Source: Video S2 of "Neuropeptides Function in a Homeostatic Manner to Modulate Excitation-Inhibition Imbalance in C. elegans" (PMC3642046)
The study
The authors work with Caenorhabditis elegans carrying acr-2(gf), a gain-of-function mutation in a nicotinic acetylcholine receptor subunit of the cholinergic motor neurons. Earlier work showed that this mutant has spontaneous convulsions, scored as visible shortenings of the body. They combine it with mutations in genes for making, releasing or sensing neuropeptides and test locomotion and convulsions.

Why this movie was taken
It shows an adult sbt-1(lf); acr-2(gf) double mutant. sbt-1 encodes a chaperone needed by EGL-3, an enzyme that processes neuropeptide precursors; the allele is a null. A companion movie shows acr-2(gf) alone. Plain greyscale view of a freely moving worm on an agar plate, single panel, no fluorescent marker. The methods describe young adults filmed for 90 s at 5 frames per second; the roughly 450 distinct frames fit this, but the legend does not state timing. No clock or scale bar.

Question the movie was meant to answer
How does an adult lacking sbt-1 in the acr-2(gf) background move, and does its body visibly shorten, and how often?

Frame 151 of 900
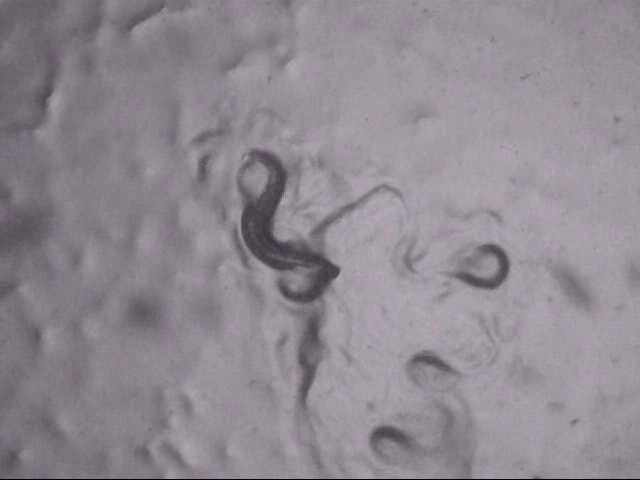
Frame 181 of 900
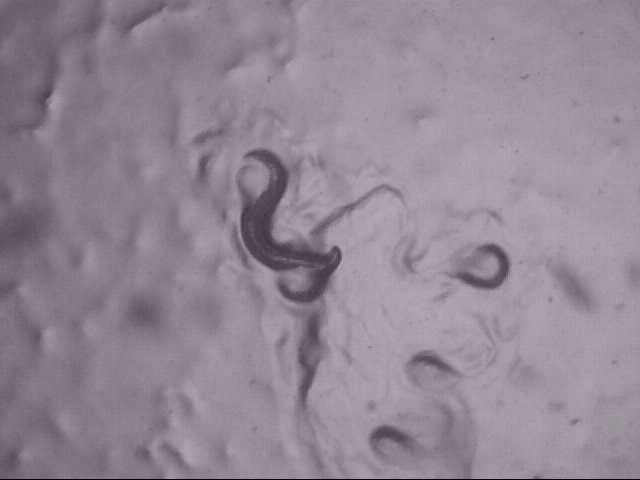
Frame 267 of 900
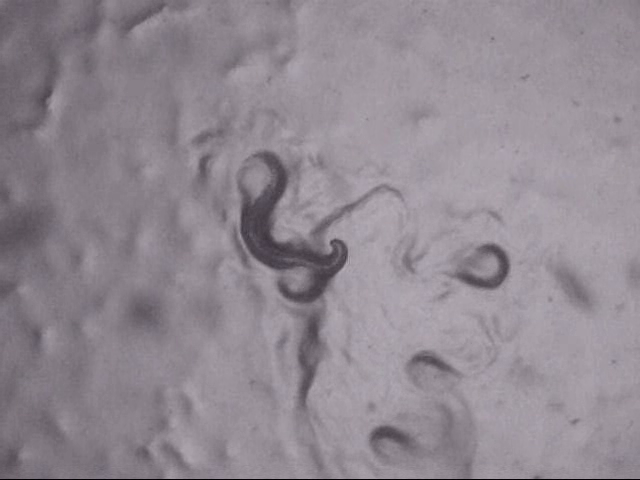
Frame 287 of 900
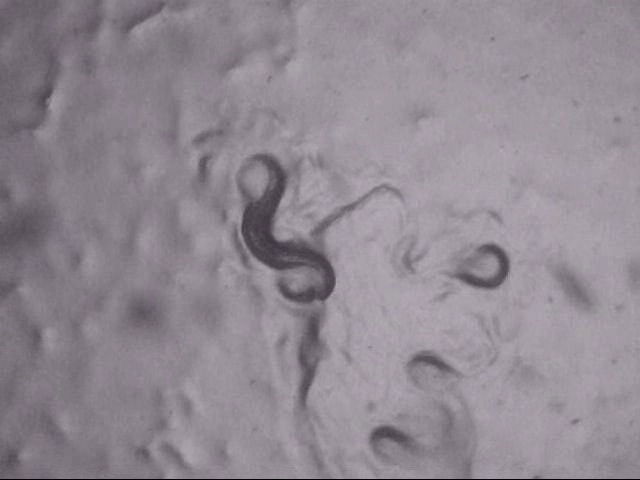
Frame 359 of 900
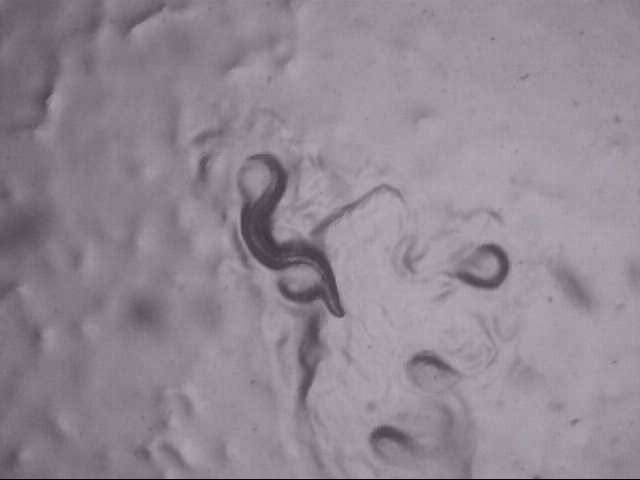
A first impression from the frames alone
Whole-body shortenings persist without SBT-1 and recur in a loose rhythm. Seen: five times (about frames 121-145, 265-287, 413-445, 567-577, 784-800) the tail bend draws in and the trunk shifts inward while the head end blunts or curls. The body then lengthens again. Four onset gaps are near 15, 15, 15 and 22 s if the methods' timing applies. Established: acr-2(gf) raises cholinergic excitation and weakens GABA inhibition, and SBT-1 is needed for efficient EGL-3 processing. Inference: SBT-1-dependent peptides are not required to generate convulsions. The spacing suggests a slow build-up or refractory process in the cord rather than random triggering. One animal cannot show whether the rate is raised or lowered.

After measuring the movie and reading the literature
Mutant worms convulse, with only hints of rhythm
A worm lacking a peptide-processing helper shortens suddenly about six times in one film, which the paper already reports for this strain, while the apparent rhythm rests on one worm per strain and depends on how events are counted.

What could not be tested comes first. A rhythm claim needs many animals, a known clock and intervals from acr-2(gf) alone; the movies give one worm per genotype, no clock, and an acr-2(gf) worm that is coiled for much of its film. The one robustness test available, changing the event threshold, weakened the rhythm.

The sbt-1(lf); acr-2(gf) adult stays nearly in place and is seen to draw in suddenly six times: the reader's five events plus one near frame 885. The hook edge steps toward the head in five of six, by 2.5-4.2 px against 0.26 px noise. Hand-traced hook-to-head length falls by 4-12% in six of six, but only three of six exceed a 2 px tracing error. The tail edge moved slightly toward the trunk in events 2-4, which argues against backing up; it was flat or contradictory in the other three. A step near 697 had no useful length change and is excluded. Trunk width at one fixed row fell instead of rising, which does not support simple thickening, though the trunk shifts there.

The egl-3(lf); acr-2(gf) movie is the clear positive case: nine abrupt drops, 9-12% in eight profiled. In unc-31(lf); acr-2(gf) there were none at 4%, three at 3%, with its tail partly in shadow.

That convulsions do not require SBT-1 is already in the source paper, which goes further: loss of sbt-1 raises them to about 11.6 from about 8 per minute, n=24. Figures 3, 4 and 6 add no sbt-1 data or event timing.

Spacing in the sbt-1 worm is 14.2, 14.8, 15.0, 21.8 and 10.0 s at the nominal rate, CV 0.28. This is too even for a memoryless process (P=0.008), but a 5-8 s dead time removes the conflict (P=0.07-0.27). In the egl-3 worm the CV is 0.13 at 3-5% thresholds, but 0.29 at 1.5-2% and 0.38 at 6%. Its 4-7 s relengthening could itself supply dead time. A refractory process is therefore possible, not shown, and nothing here places it in the nerve cord.

Counts of 4 and 6 per minute on a 90 s base are far below the published 11.6 and 13.9, so absolute seconds are unsafe.

Nearest papers (source; PMC2787625; PMC7930185) give mean rates or call events sporadic. What remains new is a weak hint about intervals in two worms.

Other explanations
(1) Random triggering with relaxation dead time, evenness partly chance: about 45%. Sbt-1, six events: P=0.008 with no dead time, 0.07 with 5 s, 0.27 with 8 s. Egl-3, nine events: 0.00001, 0.001, 0.13, but only at 3-5% detection thresholds: CV is 0.13 there, 0.29 with ten events at 1.5-2%, 0.38 with eight at 6%. No P was computed for those. (2) Reversals or head movements: about 5-10% for individual weak events (269, 567, 885), whose traced drop is within tracing error. (3) Defecation contractions: under 5%, established period is about 45-50 s. (4) Codec artefact: excluded for the five named events. (5) Wrong clock: open. On 90 s the clear counts are 4 and 6 per minute against published about 11.6 and 13.9; on 30-45 s they are 8-12 and 12-18. Stricter counting or atypical animals would also explain it.

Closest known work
Nearest: PMC3642046 (source; passages and Figures 1, 3, 4, 6 opened): same genotype, persistence and increase of convulsions; differs only in lacking interval analysis. PMC2787625 (passages opened): acr-2(gf) 9±1 per minute, scored as nose moving back without tail moving; no interval analysis in passages read. PMC7930185 (passages opened): calls convulsions sporadic, which does not favour a rhythm; cord lesions give independent anterior and posterior convulsions. PMC7326331 and PMC7272019 (passages opened): rates only. Left as new: only a weak, one-animal hint of even intervals.

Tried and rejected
Dense optical flow gave no output. Fixed-row trunk width went the wrong way. Automatic midline of the main worm failed because an agar groove touches the head, so midlines were hand-traced, unblinded. Anchor-to-head length in S1 and S5 drifts with posture; S1 is coiled early. Tail-edge test was inconclusive in 3 of 6 events. Unc-31 at 1.5-2% gave 12-13 irregular small drops, so low thresholds pick up posture. No timing metadata.

